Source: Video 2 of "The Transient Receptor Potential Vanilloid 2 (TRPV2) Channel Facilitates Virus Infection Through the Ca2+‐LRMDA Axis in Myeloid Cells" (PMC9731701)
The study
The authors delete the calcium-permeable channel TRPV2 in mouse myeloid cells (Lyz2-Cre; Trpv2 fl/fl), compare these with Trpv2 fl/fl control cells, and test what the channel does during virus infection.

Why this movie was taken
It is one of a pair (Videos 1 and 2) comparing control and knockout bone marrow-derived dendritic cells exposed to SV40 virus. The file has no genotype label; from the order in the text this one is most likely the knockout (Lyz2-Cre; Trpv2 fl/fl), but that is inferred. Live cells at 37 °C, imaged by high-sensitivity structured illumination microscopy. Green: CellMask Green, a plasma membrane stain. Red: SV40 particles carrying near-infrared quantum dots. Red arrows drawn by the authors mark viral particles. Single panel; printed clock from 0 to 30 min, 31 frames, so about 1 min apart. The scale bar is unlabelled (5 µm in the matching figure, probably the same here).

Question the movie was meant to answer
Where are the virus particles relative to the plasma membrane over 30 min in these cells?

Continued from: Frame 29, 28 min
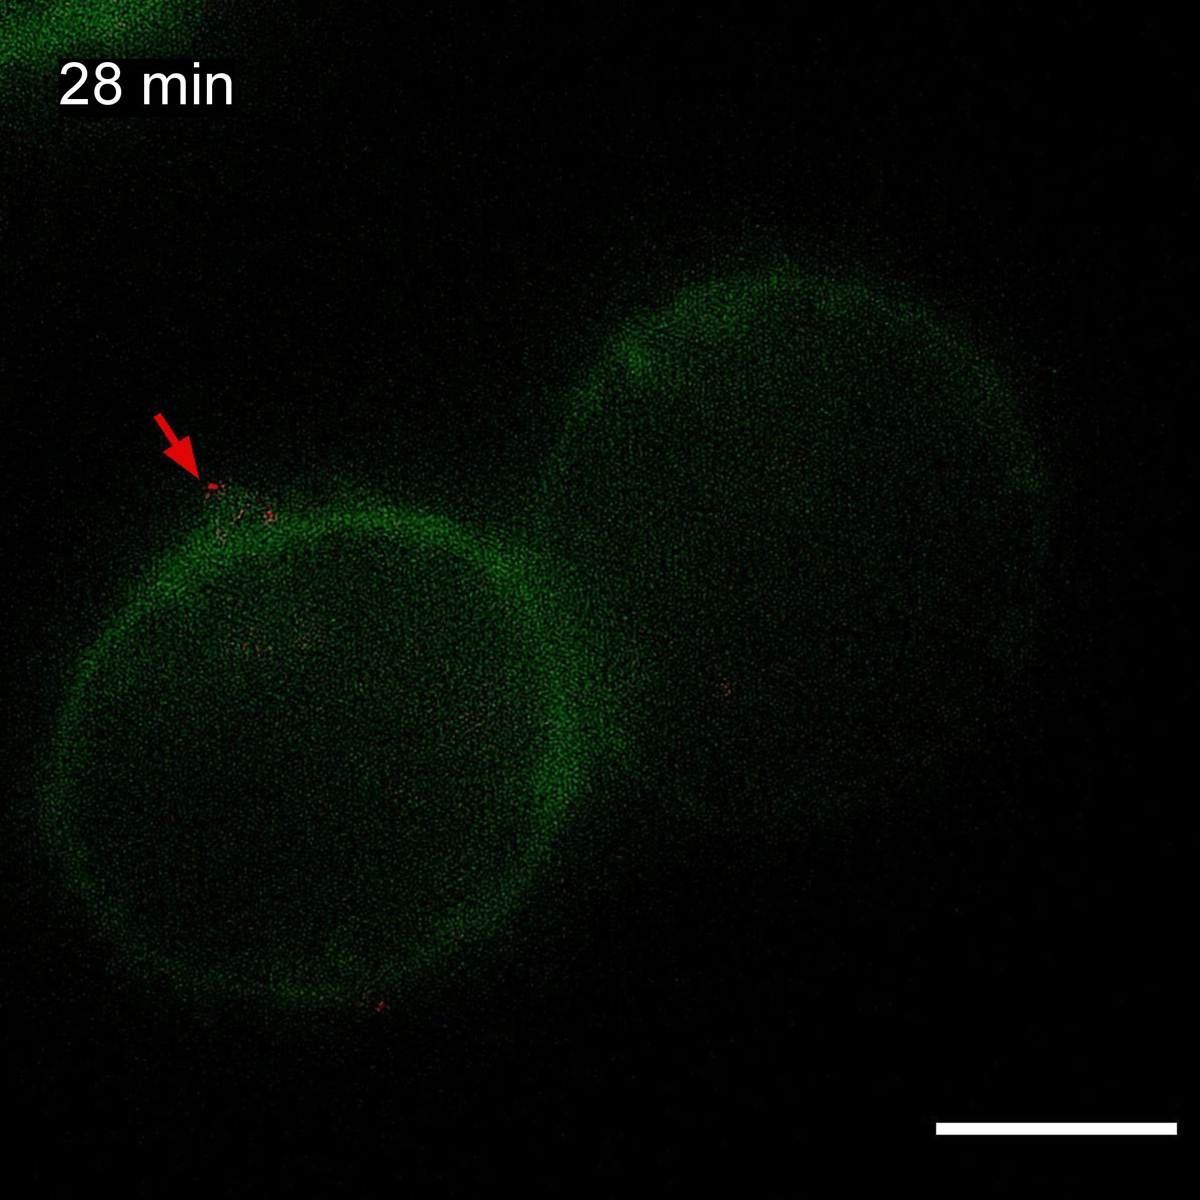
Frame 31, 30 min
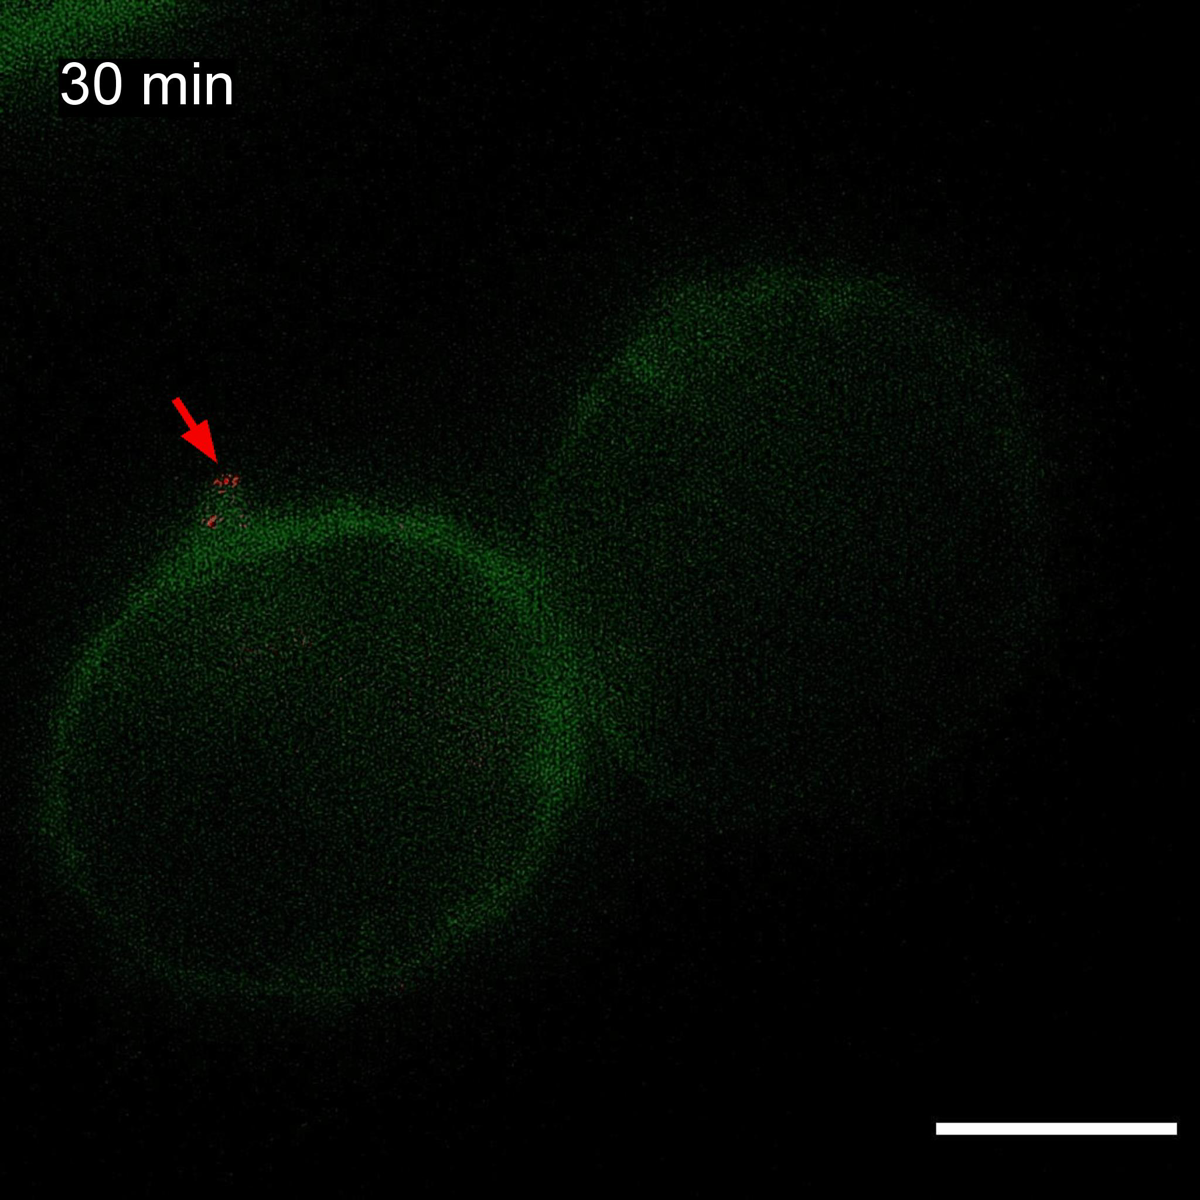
The lower cell ends the assay with the arrowed SV40 still outside its main outline, on a membrane lobe that has narrowed into a short stub. At 29 min virus signal gathers along the lobe's near flank and base; by 30 min it lies mainly at the tip and base, about 0.9 µm apart, while the far-flank signal is faint and closer in. The lobe may have contracted sideways or turned edge-on. It has persisted for over 20 min, whereas blebs in other cells usually retract within a few minutes, so an attached vesicle or stable protrusion now seems likelier than an ordinary bleb.

The opposite peripheral virus dims to a trace at the margin, and the uptake candidate near it and the neighbour's internal signal are lost by 30 min without a traced path into the cytoplasm. CellMask also dims in both cells, so focus change or bleaching may contribute.

No arrowed virion crosses the membrane in 30 min. The one particle that moved from the outer to the inner side of the band never clearly left it. If these are knockout cells, this fits impaired entry without TRPV2, but only the control comparison can test that.

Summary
SV40 typically enters by binding GM1 gangliosides, whose membrane curves around the capsid and pinches inward (PMC6832212). TRPV2 supports particle uptake by macrophages in other work, through calcium influx, depolarisation and actin reorganisation (PMC5844937), so it could influence this step. Here two touching dendritic cells, probably TRPV2 knockouts, start with SV40 at their surfaces (0 min). The lower cell reshapes beneath the arrowed virus: membrane bulges by 4 min, projects by 6 min and forms a rounded lobe by 12 min. Virus groups occupy both flanks by 16–20 min, and the tip and base of a narrower stub at 30 min. They move with this membrane and stay outside the main outline. The lobe is probably a stable protrusion or attached vesicle. On the opposite flank one particle stays outside, while a weaker one shifts from the membrane's outer edge (2–7 min) to its inner side (14–25 min), then back to mid-band as it dims. Weak internal signals, one present from 0 min, persist beneath the arrowed site. The neighbour rounds up while its virus signals flicker. Much apparent motion could be quantum-dot blinking, cell drift or focus change.

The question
The movie answers this partly. The arrowed SV40 stays on or just outside the plasma membrane for 30 min: at the rim at 0 and 4 min, on the lobe at 12 and 20 min, and on the stub at 30 min. The opposite outer particle also stays peripheral (4, 12 and 20 min). One unarrowed particle crosses the width of the membrane band by about 0.65 µm, but never clearly separates from it, so entry is possible there but not shown. Weak signals 1.3–2.4 µm below the rim may also be internal virus; one optical section cannot separate vesicles from membrane above or below. In the paired movie, probably the control, much virus already lies inside the cell outline at 0 min. That contrast fits impaired entry without TRPV2, but the genotypes are inferred, the pair shows few cells that differ from the start, and SV40 uptake can be slow.

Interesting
1. A membrane lobe forms where virus already sits and lasts over 20 min. Virus might trigger protrusion or stalled engulfment, or debris may have attached there. The association is clear, but causation is weakly supported. Actin and phosphatidylserine reporters in 3D, with virus-free and capsid-only controls, would test this.

2. A particle on the opposite flank moves from the outer to the inner side of the CellMask band between about 7 and 14 min and lingers there for over 10 min. It may sit in a pit that fails to pinch off, which would place the block at scission rather than binding. A tethered particle beside it also comes closer to the membrane, so tilt could contribute, and confidence is low. Z-stacks, with antibody staining of external virus before permeabilisation, would separate these; the same test would settle the weak deep signals.

3. CellMask stays mainly at the smooth cell edge, with no obvious stained vesicles inside, whereas the paired cell has many stained vesicles and a fringe of fine protrusions. Bulk endocytosis and surface ruffling may be low here, either from TRPV2 loss or from maturation or stress. The paired cell is also stained more brightly and only a few cells are shown, so confidence is low to moderate. Dextran and transferrin uptake in both genotypes, with maturation markers, would test it.

